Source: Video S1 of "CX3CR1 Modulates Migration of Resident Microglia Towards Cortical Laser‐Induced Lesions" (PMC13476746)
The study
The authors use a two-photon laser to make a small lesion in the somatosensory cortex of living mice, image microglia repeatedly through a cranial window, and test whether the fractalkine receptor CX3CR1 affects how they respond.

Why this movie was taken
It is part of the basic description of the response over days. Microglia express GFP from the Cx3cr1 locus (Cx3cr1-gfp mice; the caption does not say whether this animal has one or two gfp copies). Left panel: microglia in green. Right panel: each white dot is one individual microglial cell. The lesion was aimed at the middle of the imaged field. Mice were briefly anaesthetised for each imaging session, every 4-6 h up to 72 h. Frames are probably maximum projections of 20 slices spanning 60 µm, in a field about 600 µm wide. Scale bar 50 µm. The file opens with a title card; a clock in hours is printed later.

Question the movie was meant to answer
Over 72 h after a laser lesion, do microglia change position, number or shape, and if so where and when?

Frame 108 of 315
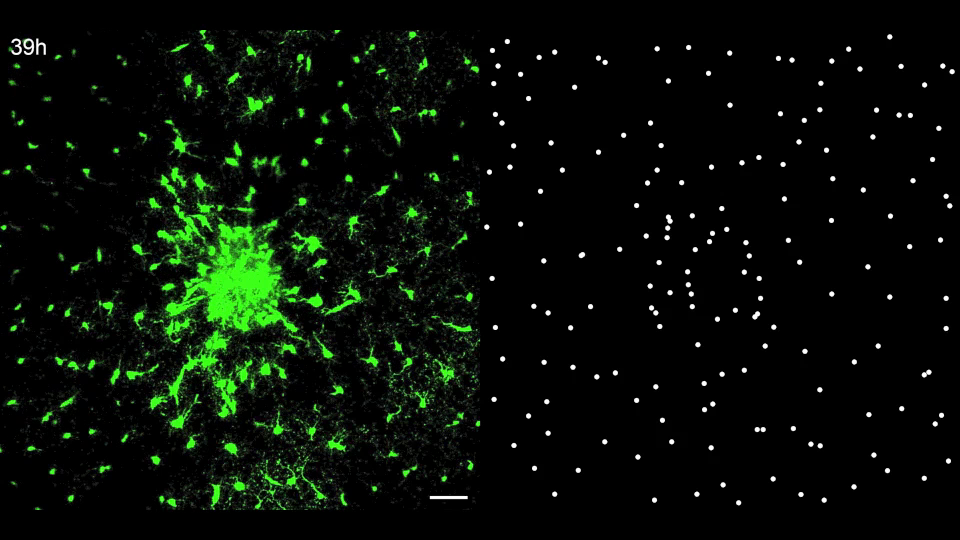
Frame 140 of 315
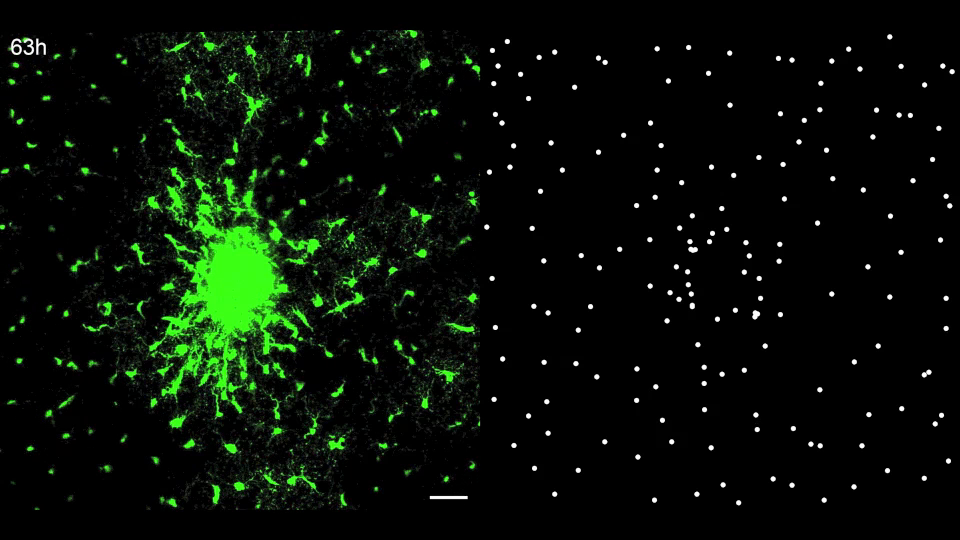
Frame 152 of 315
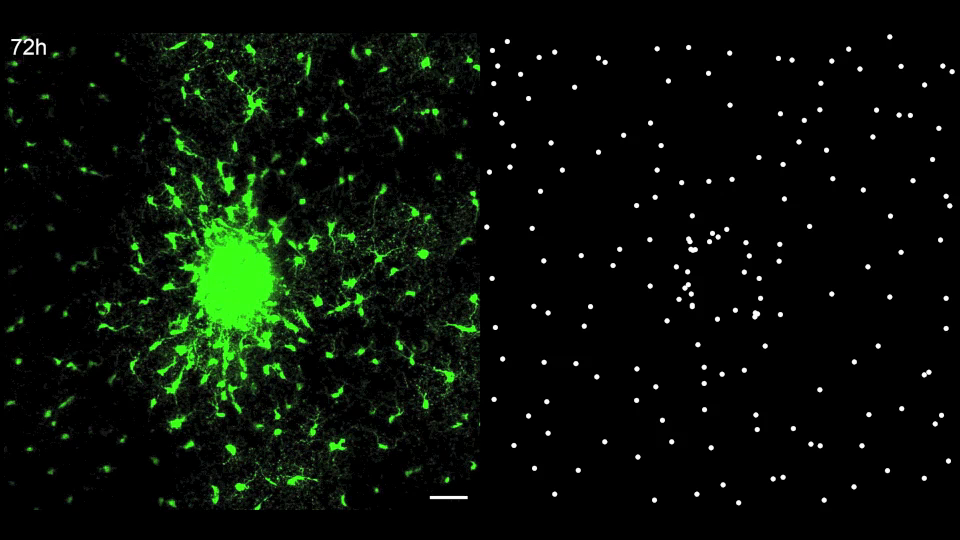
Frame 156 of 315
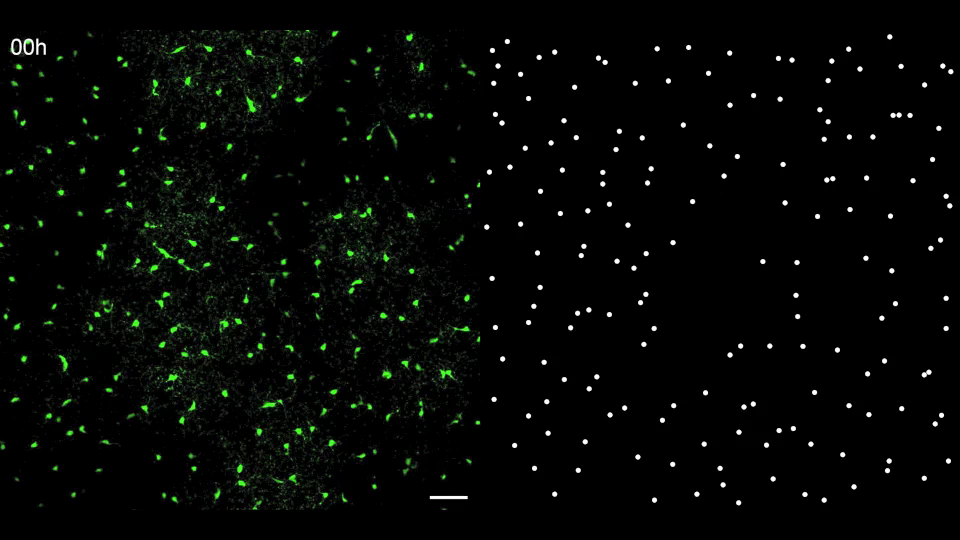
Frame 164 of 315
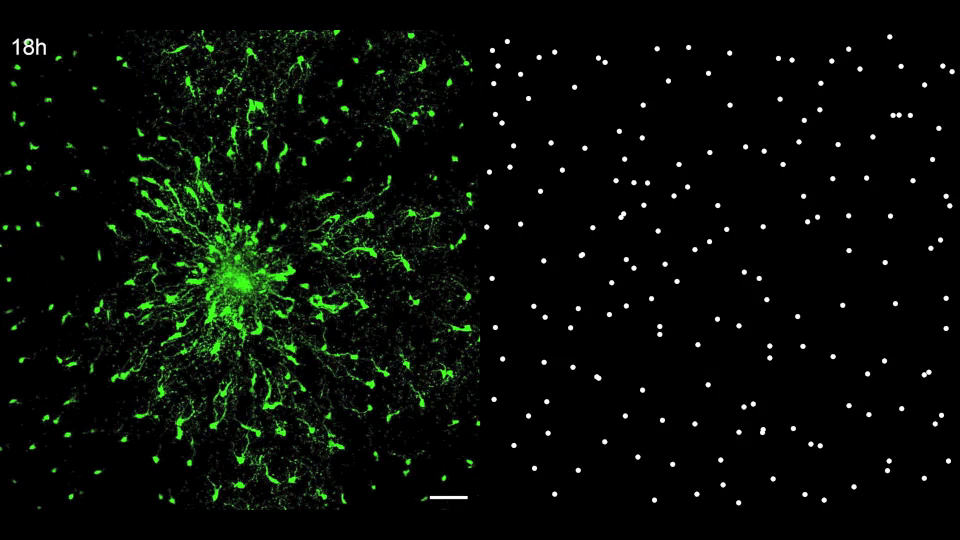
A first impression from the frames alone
Single microglia become lasting pairs late, in a zone that has lost neighbours to the lesion. Frames: four single somata become pairs between 54h and 66h, all on one flank, and persist to 72h with only one member dotted. In one, the arm of a forked cell becomes a separate soma. Established: microglia can divide after focal injury, and an earlier microbleed study (PMC6019563) reported late division in a similar shell. Inference: emptied territory, rather than contact with the lesion, may license division. Confinement to one flank is unexplained; it may reflect clearer imaging there, since the other flank is crowded. Entry from another depth is not excluded.

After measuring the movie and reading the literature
Microglia near a laser lesion probably divide late
About two and a half days after a tiny laser injury in mouse cortex, four microglia about 160-210 µm away, which had already moved in and settled, each became two bodies, most likely by dividing (three of the four well supported), as the source paper and an earlier microbleed study already report for other cells.

Two limits first: none of these cells has EdU or depth data, so division is an inference; and the one test of the proposed cause that the movie allows gave it no support.

When a small patch of cortex is burnt with a laser, microglia crawl in and pack around it. The first reader noticed that, after this migration, four single cells on the right flank become pairs. All 4 of 4 do, and last to 72h. In 3 of 4, the mother loses about 40-60% of its soma area as the partner appears, at all three thresholds tried. The clearest is a stationary soma of 58 pixels at 54h replaced by bodies of 28 and 32 at 57h. The fourth, the arm of a forked cell, is weaker: its lower soma does not shrink, and cells had converged there earlier, so two touching cells may have parted. Video S3 shows one EdU-proven division with a similar elongated-then-split form.

Area must be read with care. Of 65 static somata without a scored new neighbour, 14 shrank as much, and one of five hand-picked controls fell about 40% between 51 and 54h. Yet 7 of 9 somata that did gain a neighbour shrank, a clear excess (p=0.0016), though those seven are not fully independent. Shrinkage supports division only together with a new adjacent body.

The pairs are not confined to one flank. Probable ones form above, below and on the left, the left one threshold-dependent. The reader's suspicion that the other side is harder to see is probably right.

Emptied territory is not shown to be the trigger. The authors' dots thin from 56 to 45 between 140 and 250 µm by 51h, and all four parents had moved in and settled by about 36h. But only 1 of 4 parents clearly lost local neighbours (7 to 7, 4 to 5, 5 to 4, 7 to 3), against 8.3 to 6.6 around 21 comparison cells. Four cells at one lesion settle nothing.

The biology is in print. The source reports EdU-confirmed division after migration at 40-49h and about 123-136 µm. Ahn et al. (PMC6019563) report division from about 40h in a shell of about 175 µm radius where density fell, and propose and model density loss as the trigger. What is left is a handful of unmarked late examples, two slightly beyond the source's plotted distances. Mapping divisions against local neighbour loss in the original stacks, over all lesions, would be the useful test.

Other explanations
(1) A cell entering the 60-µm projection from another depth: about 10-15% per pair, highest for B (24 µm off, new body larger than mother). For: a body at about (370,226) comes and goes at 42-45h; Fig. S3 shows somata at many depths in such a slab. Against: simultaneous mother shrinkage in A, B, D and the forked precursors.
(2) Two overlapping or touching cells separating: about 30% for C, which is large and compound from 39h and lies where cells converged at 18-27h, and whose lower soma does not shrink; about 30% for L1, which is threshold-dependent and approached by another dotted cell; about 5% for A and D. The source warns of this error.
(3) Gain or threshold artefact in the area measure: it does affect individual sessions (F, and D at 48h), so area alone is weak; it cannot create separate bodies lasting 3-6 sessions. Under 5% for the pairs themselves.
(4) Flank-specific biology: not supported, since 3 probable pairs lie on other sides; visibility explains the bias better.

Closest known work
Nearest: PMC6019563 (Ahn 2018, opened). Laser microbleed; microglia migrate in; division from about 40h, two cells replacing one larger cell; EdU+ cells in an about 100-µm-wide shell at about 175-µm radius where density had fallen; density loss proposed and simulated as trigger. Same: timing, radius, appearance, hypothesis. Differs: haemorrhage, individual cells followed 48h. Left as new: only a few later individual examples (57-66h) around a plain lesion.
PMC13476746 (source, opened): same preparation and EdU-proven division; no density-trigger claim in the passages read.
PMC8341987 (opened): after depletion, elongated doublet somata split into two cells that move apart, as in A; depletion rather than lesion.
PMC12384364 and PMC6383943 (abstracts only): contact inhibition in vitro; self-renewal after ablation.

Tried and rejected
Automatic search for newly lasting somata: 35 events, mostly migration or rim segmentation; used only to nominate cells. GFP soma counts per sector: confounded by brightening and core fragmentation (right 150-225 µm: 12 at 0h, 14 at 51h; left 16 and 14), so dots were used. Neighbour-loss test: no consistent loss around parents. Halving alone as a division marker: rejected, 14 of 74 somata halve without a scored partner. Candidates L2, T1, L5 and ambiguous L4 not counted. My first wording of the controls, which hid F's fall from 47 to about 28 px, is corrected.

